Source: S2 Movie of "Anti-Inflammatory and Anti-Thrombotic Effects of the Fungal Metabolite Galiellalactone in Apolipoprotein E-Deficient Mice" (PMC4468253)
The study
The authors feed apolipoprotein E-deficient mice (C57BL/6 background, prone to atherosclerosis) a normal or a western-type diet for 18 weeks. Western-diet mice are injected every other day for the last 6 weeks with the fungal metabolite galiellalactone or with vehicle. The authors then look at inflammation, clotting and platelets in these animals.

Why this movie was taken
It is the western diet plus vehicle (PBS + 10% ethanol) example; companion movies show the normal diet and western diet plus galiellalactone. The left common carotid artery of an anaesthetised mouse was tied off for 5 min near its bifurcation to injure it, then released. Platelets from a donor mouse of the same genotype, labelled with a carboxyfluorescein dye (green), were injected through a jugular vein catheter. Single view, intravital wide-field high-speed epifluorescence, 10x water objective, about 30 min after the ligation. No clock is printed and the frame interval is not given. Scale bar 100 µm.

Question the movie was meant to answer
How do the labelled platelets behave at the injured artery wall in a vehicle-treated western-diet mouse?

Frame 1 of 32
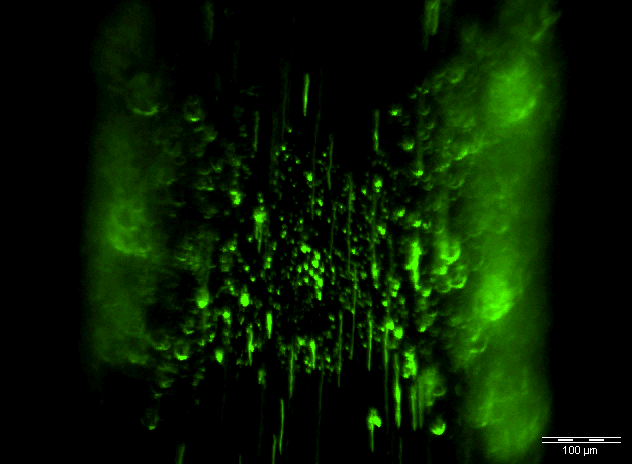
The common carotid artery is lined by endothelium that normally keeps platelets from sticking, through nitric oxide, prostacyclin and a covering that hides the matrix beneath. In other mouse carotids, a transient ligature destroyed this lining and exposed the layer below (PMC3720811). In other arterial injury work, exposed collagen then binds von Willebrand factor, platelets tether through GPIb, activate through GPVI, and hold firm through integrins such as αIIbβ3, which also link platelets to one another. Here the donor platelets carry carboxyfluorescein, so they report where platelets go, not whether they are activated; the mouse's own platelets, red cells and fibrin are unseen. The movie probes how readily this wall captures platelets in a hyperlipidaemic, vehicle-treated animal.

About 30 min after injury, the wall already carries many platelets. Compact spots, too sharp to have moved far during the exposure, crowd a band roughly 300 µm long across the vessel, probably the ligated segment, while the facing wall beyond either end is nearly bare. Larger bright clumps suggest small aggregates, but no thrombus fills the lumen. Streaks along the vessel axis are platelets carried by blood during the exposure, so flow persists. The flanks probably mix labelled platelets on the curving side walls, out of focus, with diffuse glow from tissue, because the haze along one side runs past the band. Later frames must show which spots stay attached.

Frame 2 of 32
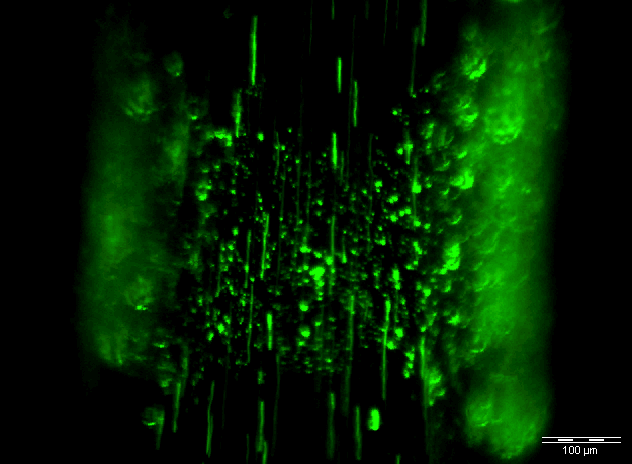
The injured wall keeps its hold on platelets, but part of what it holds is being exchanged. The band of attached platelets has the same extent, with nearly bare wall still bordering it, so adhesion remains confined to a fixed patch, as expected if exposed matrix, rather than flow alone, sets where platelets stick. Several spots and small clusters sit at nearly the same places in both frames, including a clump on the bare wall beyond the main band, and these are probably held firmly by integrins.

Other bright clumps have gone, including a long one near the side wall, while new ones appear mid-band. Platelets or small aggregates have probably detached, slid or arrived, perhaps on reversible GPIb–von Willebrand factor tethers, although the unknown frame interval prevents tracing individuals. A mid-band group looks larger, suggesting recruitment, but a passing clump could overlap it. Fresh axial streaks, up to about 120 µm long, show that flow continues to deliver platelets, with no sign of occlusion.

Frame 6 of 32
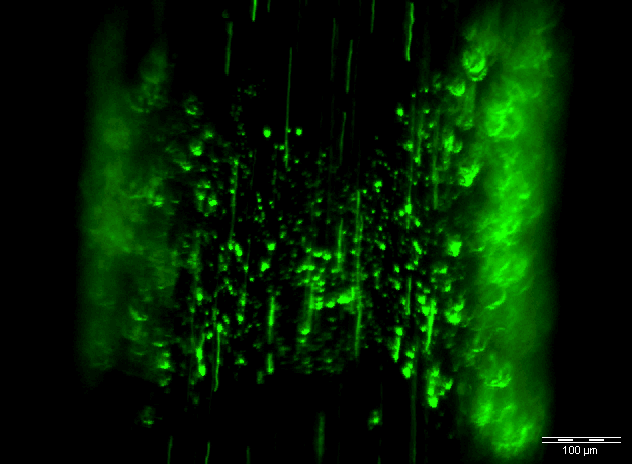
The injured wall is keeping its mid-band anchors and adding platelets beside them while still exchanging those around. The group suspected of growing is a patch of closely set spots that keeps nearly the arrangement it had at the start. The large clump lay over it only briefly, so that apparent growth was probably a passing or briefly tethered clump. New bright platelets have since gathered at the lower end of the patch as a short row, which has lasted several frames and so is better evidence of recruitment. Clusters at one edge of the band, beside the side wall, have also held and brightened, while a group at the opposite edge has disappeared.

Attached platelets probably recruit others by releasing ADP and thromboxane A2 and binding through αIIbβ3 and fibrinogen, with shear removing the loosely held ones; neither is measured here. The clump on the bare wall beyond the band remains, but smaller. Streaks still cross the band, so blood keeps moving, and the aggregates remain patchy rather than merging into an occlusive thrombus.

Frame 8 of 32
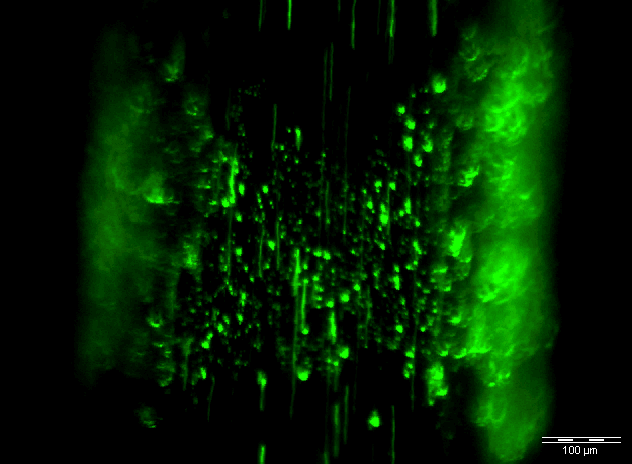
The injured wall is holding its small, probably single, platelets more firmly than its larger clumps. Many fine spots keep their pattern across the band, and a faint group at its outer fringe is also unchanged, as expected of platelets anchored directly to exposed matrix. The short row beside the mid-band patch, by contrast, has lost its largest clump and shrunk, while many of the patch's own spots remain, so the platelets added there were at least partly temporary. New clumps now sit at the band's margin and beside one side wall, where an earlier large clump has gone.

Platelets piled on others face more shear and probably rely on weaker, reversible contacts, so they may shed or slide. Short, thick streaks fit clumps moving slowly near the wall, while long, thin ones show faster transport. Some clumps might instead be platelet-coated leukocytes, which the dye cannot distinguish. The isolated clump beyond the band has stayed in place and brightened again, so local recruitment continues without visible occlusion.

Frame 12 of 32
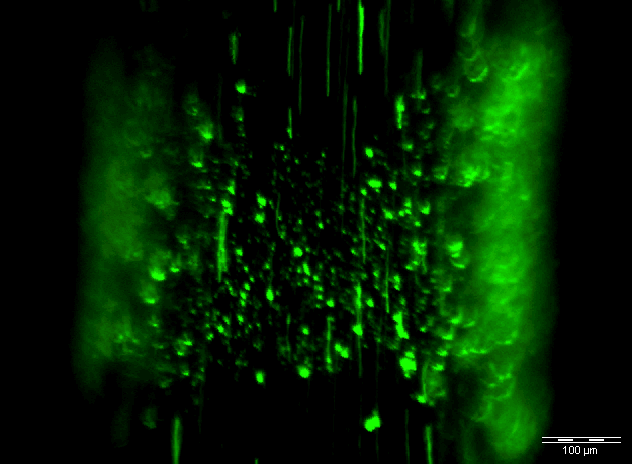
The injured wall is adding platelets at a few sites while keeping most of its existing anchors, so capture continues without yet building a solid thrombus. Toward one side of mid-band, a small attached spot has widened into a bright clump that stayed in place as it grew, and a second clump has settled nearby. Such stepwise enlargement fits passing platelets binding ones already attached, probably through fibrinogen and αIIbβ3.

A clump has also lodged just outside the band and held there, near faint spots already attached, so the adhesive area has a ragged fringe. The clump isolated beyond the opposite margin is larger again.

My contrast between firm single platelets and loose clumps was too broad: one large clump at the band's margin has remained throughout this interval, while other mid-band clumps came and went. The two large clumps newly present near that margin may yet prove transient. Long streaks still cross the segment, so the lumen remains open.

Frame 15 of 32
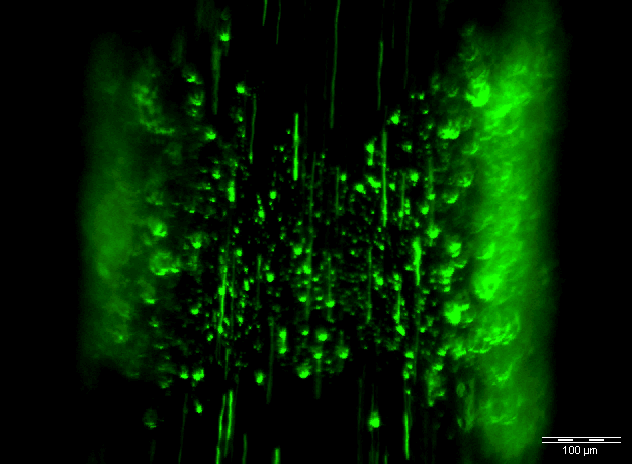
The injured wall is shedding loosely held platelet mass while keeping the sites that collected it, so the aggregates turn over without merging. The two large clumps I had flagged as possibly transient are gone, leaving only small spots at or beside their positions. They may have passed through, or flow may have sheared platelets off small anchors that remained. Two other marginal clumps have held, and the isolated one beyond them is smaller but still fixed.

Recruitment continues elsewhere: a new clump at the band's margin has stayed put over several frames, and spots have joined the mid-band clump near one side wall. Large bright clumps have also just appeared along that side wall, but these could be passing, and wall motion shifting the focus could exaggerate them. Gain and loss at neighbouring sites fits a balance between platelet cohesion, probably through αIIbβ3, and shear. Streaks still cross the segment, so the artery remains perfused.

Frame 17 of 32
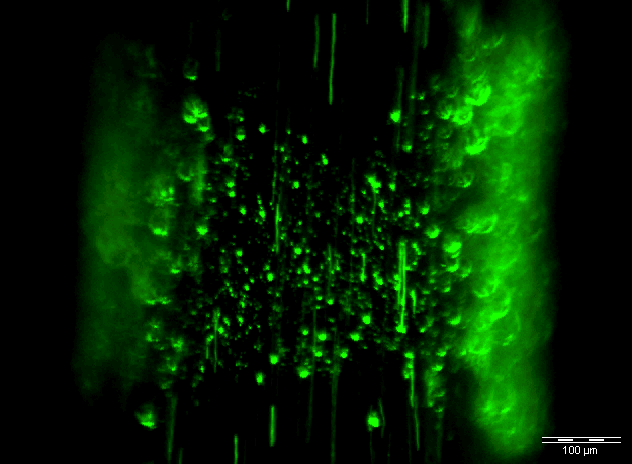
The injured wall keeps exchanging its larger platelet clumps while its anchoring sites stay occupied. Of the big clumps beside one side wall that I suspected were passing, two have gone, one at once and the other after fading, whereas the one nearest that end of the band has held. Much of that sudden gain was therefore transient, either passing aggregates or platelets too weakly attached to resist shear. The clump that had lodged just outside the band and stayed for several frames has shrunk and then left, and the faint row of spots seen there before it came is still in place. Release seems to have occurred above those anchors, not from the wall itself.

Elsewhere the wall gains mass. Near the opposite side wall, a few small spots have become a pair and then a larger clump at nearly the same site, and a faint spot on the barer wall beyond the band has brightened about threefold and held. Both fit attached platelets capturing others, probably through αIIbβ3, though focus shifts may exaggerate brightening near the curved walls.

Most other marginal clumps, the long-lived isolated one and many fine mid-band spots remain in place. Streaks still run along the vessel, so local growth is not closing the lumen.

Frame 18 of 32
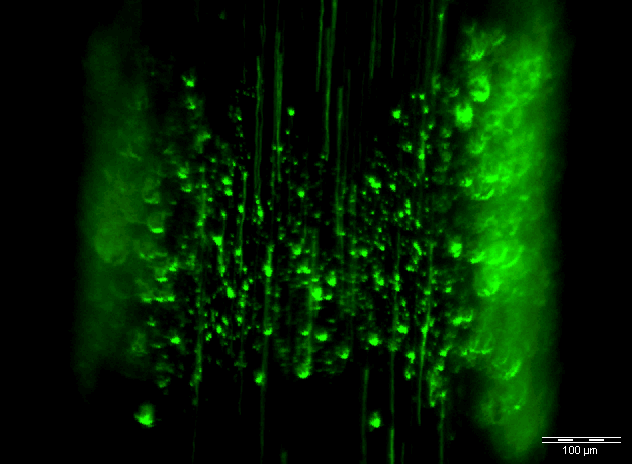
The injured wall is losing several larger platelet clumps while its anchored platelets hold, and blood may be moving faster. Streaks are longer and more numerous, some approaching 200 µm. If exposure is constant, this could be the fast phase of the cardiac pulse, although successive platelets on one path could merge into a longer line.

The clump I described as growing near one side wall has shrunk to small separate spots, so that gain was short-lived. Two clumps beside the opposite wall have also gone, yet their neighbours remain. Higher shear may be breaking weak platelet–platelet contacts, but the losses resemble earlier turnover.

Capture continues: a large clump and smaller ones have appeared mid-band and must still prove stable. A spot at the end of a bright streak is still in place, either newly caught or already anchored. Both isolated clumps on the barer wall, most marginal clumps and many fine spots persist, so firm adhesion survives and the lumen stays open.

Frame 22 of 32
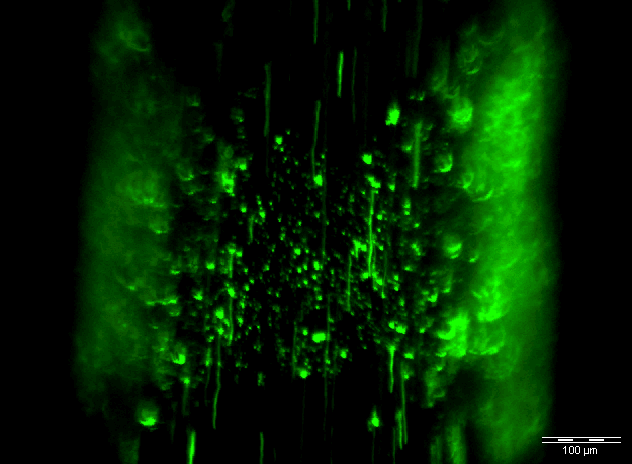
The artery's flow appears pulsatile rather than steadily accelerating, while the same wall sites keep holding platelets. Streaks shortened, lengthened and shortened again, so the earlier fast flow was brief, as expected of the cardiac cycle, assuming constant exposure. Mid-band spots blurred during a fast phase, when the wall also shifted slightly sideways, and are sharp now. This fits a pulsing wall, so some changes in clump brightness I read as gain or loss may be focal.

The large mid-band clump I left unproven vanished at once and was probably in transit. A marginal clump that had stayed for many frames has now gone, and the faint pair of spots on which it had settled is uncovered unchanged. Its platelets probably let go of the anchored pair, not of the wall. By contrast, a nearby marginal clump and a spot at the opposite margin stayed attached throughout and look larger now, perhaps by binding passing platelets, and a new bright spot has just arrived near that opposite margin. Both isolated clumps on barer wall also held. A large bright mass has just appeared beside one side wall; it could be a passing aggregate, since similar masses nearby changed place or disappeared. The lumen remains perfused.

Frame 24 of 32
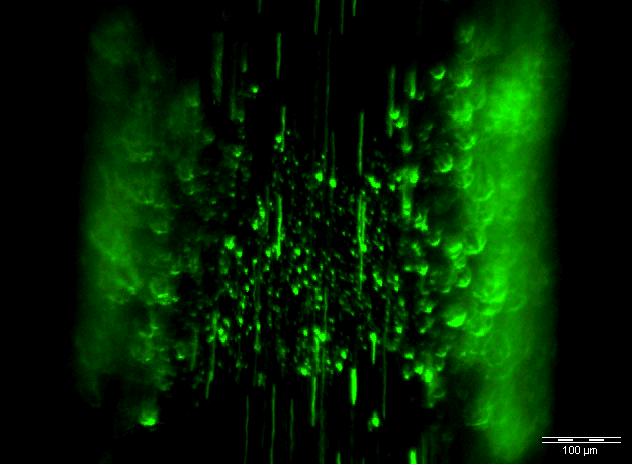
The injured wall lets an enlarged platelet clump shed its added mass at one edge of the band while it captures, or starts to capture, more at the other. The marginal clump that had grown stayed large at first. Now its swollen body has broken into a compact core with small spots beside it, and a streak runs along the vessel from the site. Probably flow stripped off the newest platelets and left those bound more firmly, although an overlapping passing or arriving platelet could also make the streak. Recent growth therefore did not become stable mass.

Near the opposite margin, the spot that had just arrived moved about 4 µm along the vessel and then stayed put, as expected if a brief slip on reversible tethers gives way to firm arrest. The persistent spot on that side has gained a neighbour under a faint streak, which must still prove attached. The large mass beside the side wall cleared quickly, supporting my suspicion of transit, but a compact clump remains there. More clumps are resolved along that wall, probably partly from improved focus. Both isolated clumps and many fine spots hold, and streaks of similar length show continued flow through an open artery.

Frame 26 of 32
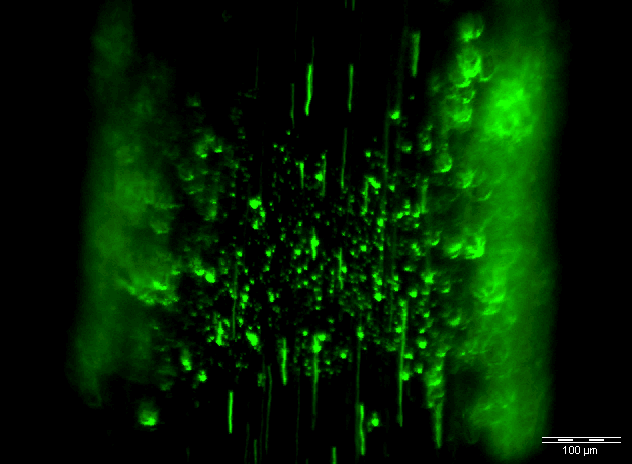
The injured wall is recapturing platelets, or having them pass, over anchors that stay put. At the margin where a clump shed its added mass, its core and a smaller spot have held throughout. The brighter platelets beside them with an axial streak cleared, then a similar bright spot and streak appeared at nearly the same place. Such repeated visits fit brief tethering, perhaps through GPIb, at a site still able to interact with platelets, but chance crossings could look alike.

Another clump at the same margin, one of the longest-lived of the band, slid a few micrometres along the vessel and then left, with fine spots still in place where it had been. It probably gave way in steps, with contacts slipping before they failed.

At the opposite margin, the neighbour I left unproven has gone while the persistent spot remains, so firm capture failed there. Mid-band toward one side wall, a settled clump has disappeared and new ones lie nearby, their stability untested. A large mass and a trailing clump at the opposite side came and went at once, while a pair of clumps by that wall held.

Many other side-wall clumps have become hazy, supporting focus shifts rather than mass loss. Both isolated clumps remain, and streaks show continuing flow.

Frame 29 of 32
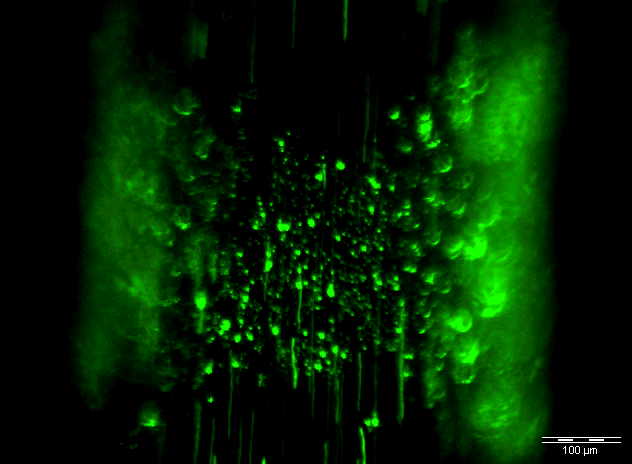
The injured wall appears to hold some platelet clumps on contacts that slip rather than lock. Two newly arrived mid-band clumps stayed through a brief fast-flow phase, then shifted a few micrometres along the vessel while small spots beside them stayed fixed; one also widened. A third new clump near the margin crept similarly. Such slow creep fits GPIb–von Willebrand factor bonds breaking and reforming, although platelet-coated leukocytes rolling on the wall could look alike. Some clumps I counted as detached may therefore have slid to nearby sites.

The isolated spot on barer wall beyond the band gained a neighbour on one side, lost it, then gained one on the other, so an attached platelet probably keeps catching others that rarely stay. Large clumps newly seen along one side wall remain unproven.

Streaks lengthened and shortened again while mid-band spots blurred and sharpened, supporting pulsatile flow through an artery that is still open.

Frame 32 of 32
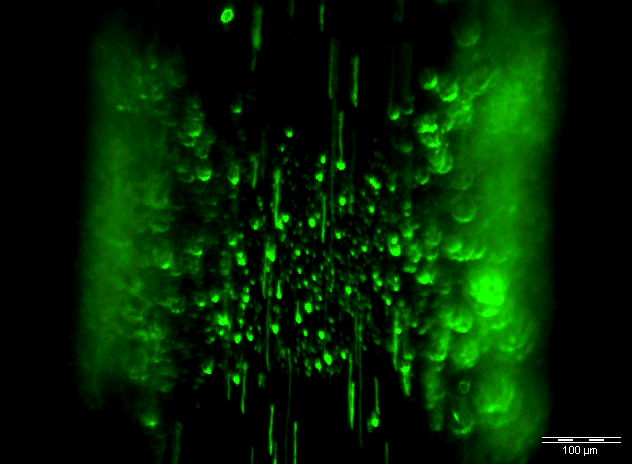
By the last frame the injured wall still keeps its anchored platelets while shedding larger clumps, so turnover has not settled into a solid plug. The three clumps that had been creeping have stopped almost completely. Two now stay fixed, as expected if slipping tethers are replaced by firm contacts, perhaps integrins. The third, a pair, held its site, then separated into two smaller spots at the end. Fine spots and an elongated mid-band cluster held throughout, and a clump newly settled lower in the band stayed put.

Along one side wall, a large clump lasted several frames, then broke into a row of small pieces as a bright mass appeared farther along the vessel. That mass could be displaced material or a passing aggregate. On the barer wall, a faint object fixed in place suddenly brightened into a ring under 20 µm across, as it had flared more weakly in earlier single frames. Platelets may be visiting an adherent cell such as a leukocyte, though a defocused passing clump over an anchored spot could look similar.

Both isolated clumps persist, one dimmer. Axial streaks show that blood still flows: this artery stays adhesive without visible occlusion. Whether the treatment alters this requires the companion movies.

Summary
Ligation probably stripped the carotid's endothelium, as histology showed after the same kind of ligature in other mice (PMC3720811), exposing matrix. In other work, platelets tether and translocate through GPIb–von Willebrand factor, then hold through collagen receptors and integrins (PMC4284388). No clock is given, so times are frame numbers. At frame 1, about 30 min after ligation, labelled platelets already crowded a band roughly 300 µm long, with nearly bare facing wall beyond it. The band kept this extent through frame 32, and the number of resolved spots stayed roughly level, so capture and loss nearly balanced.

Within it, many fine spots stayed put: nearly half of the sites occupied at frame 1 were occupied at frame 32, against about a tenth by chance. Larger clumps came and went. Three marginal clumps settled over faint spots, stayed for 7 to 19 frames, then left with faint spots still there (frames 9–17, 10–22, 7–26). Another grew and shed its added mass but kept a core (22–24). Newly caught clumps slipped a few micrometres along the vessel before stopping. Side-wall clumps also turned over, although focus shifts with the pulse exaggerate some changes. Axial streaks mean blood kept flowing. The wall stayed adhesive without visible occlusion.

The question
In this vehicle-treated western-diet mouse, labelled platelets adhere in large numbers to the injured segment. Many hold firmly as small spots, while larger clumps form, slide, shed mass or pass on without merging into an occlusive thrombus. Over 15 frames about half the fainter spots kept their site and signal, but only about a fifth of the brightest, a class that includes passing platelets. The movie answers partly. The unknown frame interval prevents rates, fast clumps cannot be tracked, and unlabelled host platelets and fibrin could hide thrombus. Activation is not reported. The companion movies (normal diet; western diet plus galiellalactone) show about 110–200 resolved spots per frame against about 520–680 here, with fewer clumps. That fits greater adhesion in this animal, but one example each, with exposure and display unknown, cannot prove an effect of diet or drug; counts across mice are needed.

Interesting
1. Clumps that newly appeared and lasted slipped about 3 µm (median) along the vessel over their first few frames, then stopped. Nineteen of 26 clearly moved the same way and two the other way, probably downstream for the majority, while 157 established spots showed no net shift. This fits GPIb translocation giving way to integrin arrest; platelet-coated leukocytes rolling, or clumps changing shape, could look alike. The motion is well supported, the mechanism a guess. Timed imaging with blockade of GPIb, P-selectin or αIIbβ3 would separate these.

2. Two isolated clumps on the barer wall kept their sites from frame 1 to 32. One was faint until it brightened about threefold at frame 16, then faded after frame 30. They may mark small lesions or activated endothelium. Their persistence is clear; the cause is a guess. Staining the fixed vessel for CD31, collagen and von Willebrand factor there would test it.

3. A faint fixed object on barer wall, visible from the start, flared briefly at frames 16 and 25 and became a bright ring under 20 µm across at frame 32. Platelets may repeatedly visit an adherent leukocyte, linking clotting to inflammation. Confidence is low, because a defocused passing clump could look similar. A leukocyte label (CD45 or Ly6G), with confocal sectioning, would test it.

